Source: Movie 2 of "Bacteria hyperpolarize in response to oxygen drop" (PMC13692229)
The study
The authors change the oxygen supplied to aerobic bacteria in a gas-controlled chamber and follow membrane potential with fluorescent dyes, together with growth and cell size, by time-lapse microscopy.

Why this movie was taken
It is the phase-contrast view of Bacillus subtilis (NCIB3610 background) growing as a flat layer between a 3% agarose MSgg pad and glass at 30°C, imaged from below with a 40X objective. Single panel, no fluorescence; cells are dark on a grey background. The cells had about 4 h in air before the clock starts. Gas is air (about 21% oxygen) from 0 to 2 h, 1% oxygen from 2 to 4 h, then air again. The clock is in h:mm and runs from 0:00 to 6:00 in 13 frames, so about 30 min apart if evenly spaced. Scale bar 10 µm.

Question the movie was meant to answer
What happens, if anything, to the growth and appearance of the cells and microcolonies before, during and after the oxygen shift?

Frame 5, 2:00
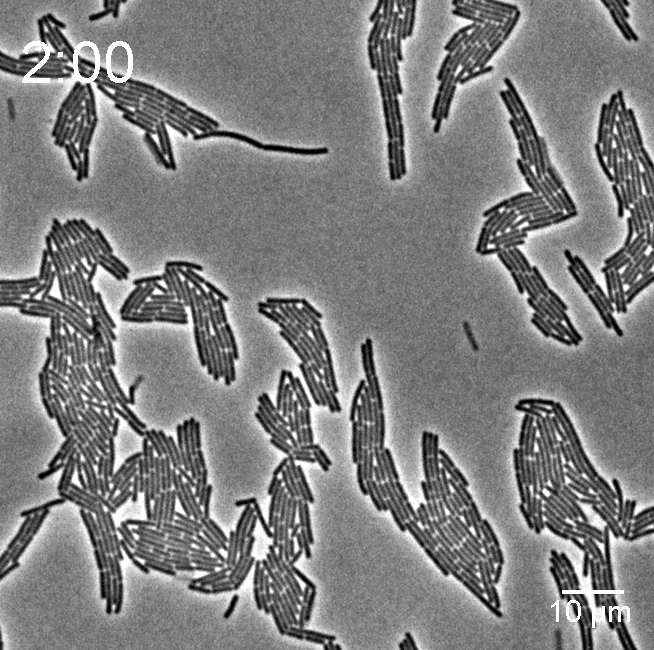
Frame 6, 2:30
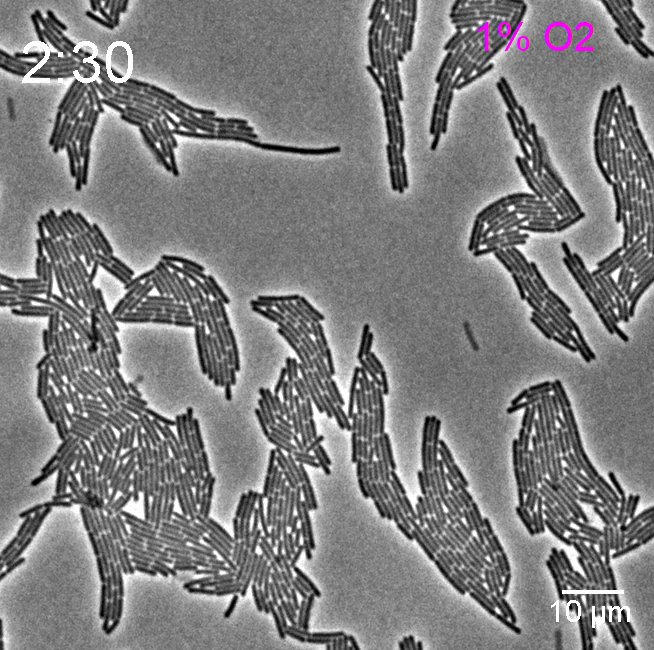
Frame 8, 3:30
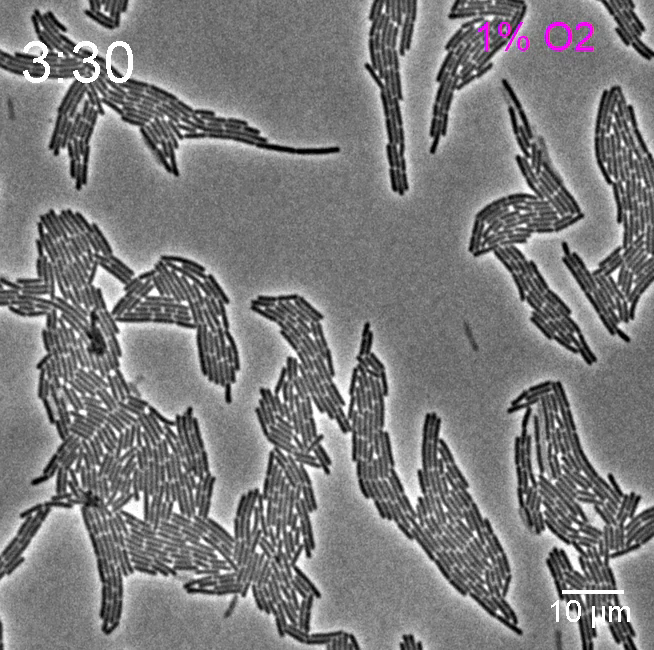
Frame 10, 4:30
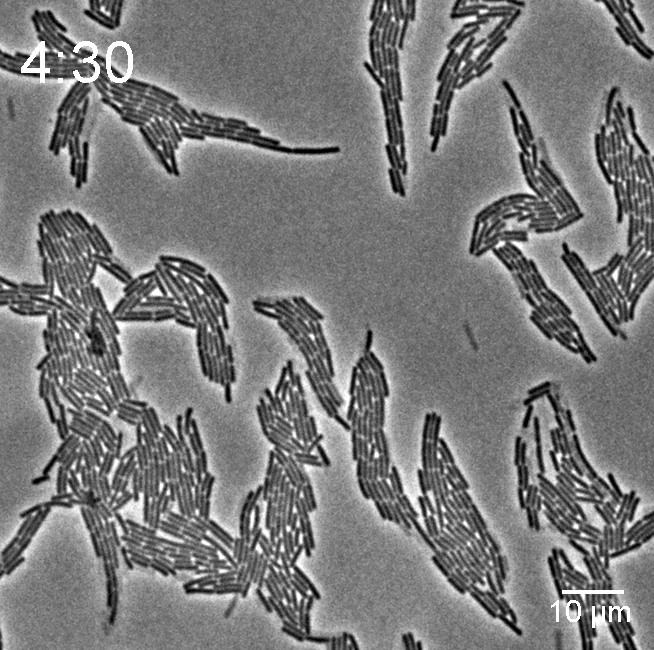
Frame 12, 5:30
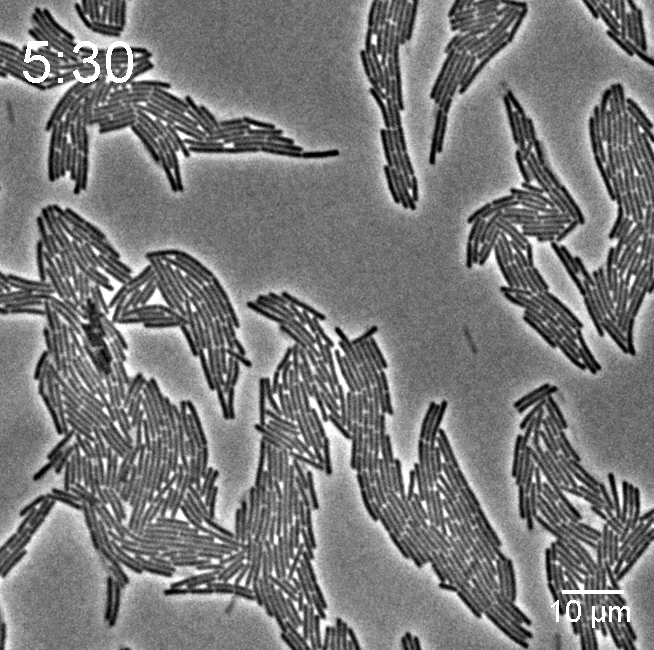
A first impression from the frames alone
Cells disappear while oxygen is still 1%, so reoxygenation cannot be the only killer. Frames: a few rods are gone by 3:30 and many by 4:00, with the 1% label still on. Loss continues at a similar or slightly higher rate by 4:30, after air returns. Established knowledge: de-energised B. subtilis can lyse through misregulated autolysins. Inference: a low-oxygen lysis programme or failure explains the first losses, while later ones may be already committed cells or added oxidative damage. It is unexpected for an oxygen shift often thought of as simple growth limitation.

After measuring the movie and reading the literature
Some bacteria vanish while oxygen is still low
In one field of Bacillus subtilis held at 1% oxygen, rod-sized pieces of the colonies began to vanish in place after more than an hour, before air was returned, which looks like cells bursting but was not tested with a death stain.

Four tests this claim needs could not be run from these files: a death stain at 1% oxygen, a constant-air field of the same age, a field held at 1% past 4:00, and an independent repeat. What follows concerns one field.

Bacillus subtilis respires in this glycerol-glutamate medium, so a fall to 1% oxygen should stop growth. It does. In this field it is also followed by loss of cells before air returns. From 2:30 to 4:30 the colonies barely move, and single rods vanish from ordered files while their neighbours stay sharp. After correcting local shifts, the lost rod-sized objects number 3 (noise level), 8, 38 and 39 in successive half hours, or 0.13, 0.66, 3.9 and 4.2% of cell pixels. The order holds over twelve settings. So 46 of 85 losses from 3:00 to 4:30 precede the 4:00 frame. Dye brightness of survivors stays high at 4:00 (143) and drops to 41 by 4:30, so cells had not yet responded to air. Reoxygenation cannot be the only killer. The rate after air is about equal, not clearly higher.

By eye, three regions show no rods missing from files in air, though a few isolated, non-growing rods fade there. I tried to put a number on this by counting gaps, but packing dominates and the measure misses even the known losses. The air comparison is therefore visual only.

ThT of the same field adds a limited clue. Of 38 objects lost by 4:00, 27 were dimmer than matched neighbours at 3:30, outside a placebo range, but not at 3:00. The 8 earlier losses do not show this (3 of 8 dimmer), and for the 39 later ones (38 matched) the effect falls within placebo. Dimming before loss is thus no general rule. ThT at vanished sites falls but stays above background.

The likeliest reading is lysis in a subset whose energy supply fails. Lysis itself is inferred, and the cause is untested: autolysins, toxins, prophages, and dye or light toxicity under low oxygen all remain. Lysis on de-energisation is known for this species, and in dormant cells autolysin deletion did not prevent killing by depolarisation.

The source text describes a plateau and shrinkage; I found no cell loss at 1% without antibiotic. Its no-antibiotic 5% control had no rise in death stain, which argues against killing at milder oxygen drops. No figure image could be opened; the supplements hold the model and tables. What is left as new is the timing of the loss in one field.

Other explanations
- Reoxygenation as the only killer: excluded for the 46 objects lost before the 4:00 frame. For the 39 lost afterwards it may contribute; 30 min sampling could hide a short burst.
- Focus loss, drift or intact detachment: about 8%. Against: sharp neighbours, almost no reverse gains, ThT falling at the same site. For: ThT at lost sites stays above background, and no stain was used.
- Ageing or crowding unrelated to oxygen: about 12%. By eye, three regions in air (0:00-2:00) show no rods missing from files, but a few isolated non-growing rods fade in air, and there is no quantitative air control because the gap test failed.
- ThT or light toxicity that needs low oxygen: about 15%, overlapping with the main reading. Cell ThT rises from 45 to 150. Against: the 38 objects lost by 4:00 were not significantly brighter at 3:00. For: the 8 earliest trend slightly brighter (153 vs 148, not significant). Extended Data 3d removes ThT but its legend reports only cell area.
- Cannibalism toxins or prophage induction: possible routes, not distinguishable.

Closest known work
- PMC13749677 (opened in passages), nearest: same species; de-energisation with CCCP misregulates wall hydrolases and lyses cells, by SYTOX time-lapse; states that oxygen limitation under a coverslip lowers membrane potential. Left as new: timing of in-place cell loss under a controlled drop to 1% oxygen, with ThT from the same field.
- PMC11317493 (opened in passages): a fraction of stationary-phase B. subtilis survive 10 h without oxygen, by plate counts; cites Jolliffe 1981 for lysis on depolarisation. Differs: dormant cells, anoxia, no imaging of lysis. It also reports that deleting major autolysins did not rescue depolarised dormant cells, which speaks against assuming autolysins.
- PMC13692229 (source, opened): same movie; growth arrest, shrinkage, lower ATP, hyperpolarisation; no cell loss found in the text.
- Jolliffe, Doyle and Streips 1981: not opened, known through those citations. PMC2935000: tried, not in the open collection.
- Memory leads, unverified: 1950s anaerobic autolysis of B. subtilis; Arjes 2020 on oxygen depletion and viability. Searches did not return them.

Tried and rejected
- Fixed-position loss counts (151, 598, 1083 of 5,234 patches; 14 and 107 reversals; backward control 219): overcounted because colonies shrink and shift.
- ThT an hour ahead as a predictor: no difference (p=0.29 and 0.35).
- ThT dimming before loss as a general rule: clear in 1 of 3 cohorts; within placebo range in the last and absent in the first.
- Gap counts as an air control: dominated by packing, blind to known losses.
- Edge preference: no usable contrast, 98% of lost and 95% of all cell pixels count as edge.
- 4:30->5:00 and the air phase: cells grow and move too much.
- My earlier statement that ThT rises 'about fourfold' was not measured when made; it is 45 to 150, about 3.3-fold in 8-bit display units.

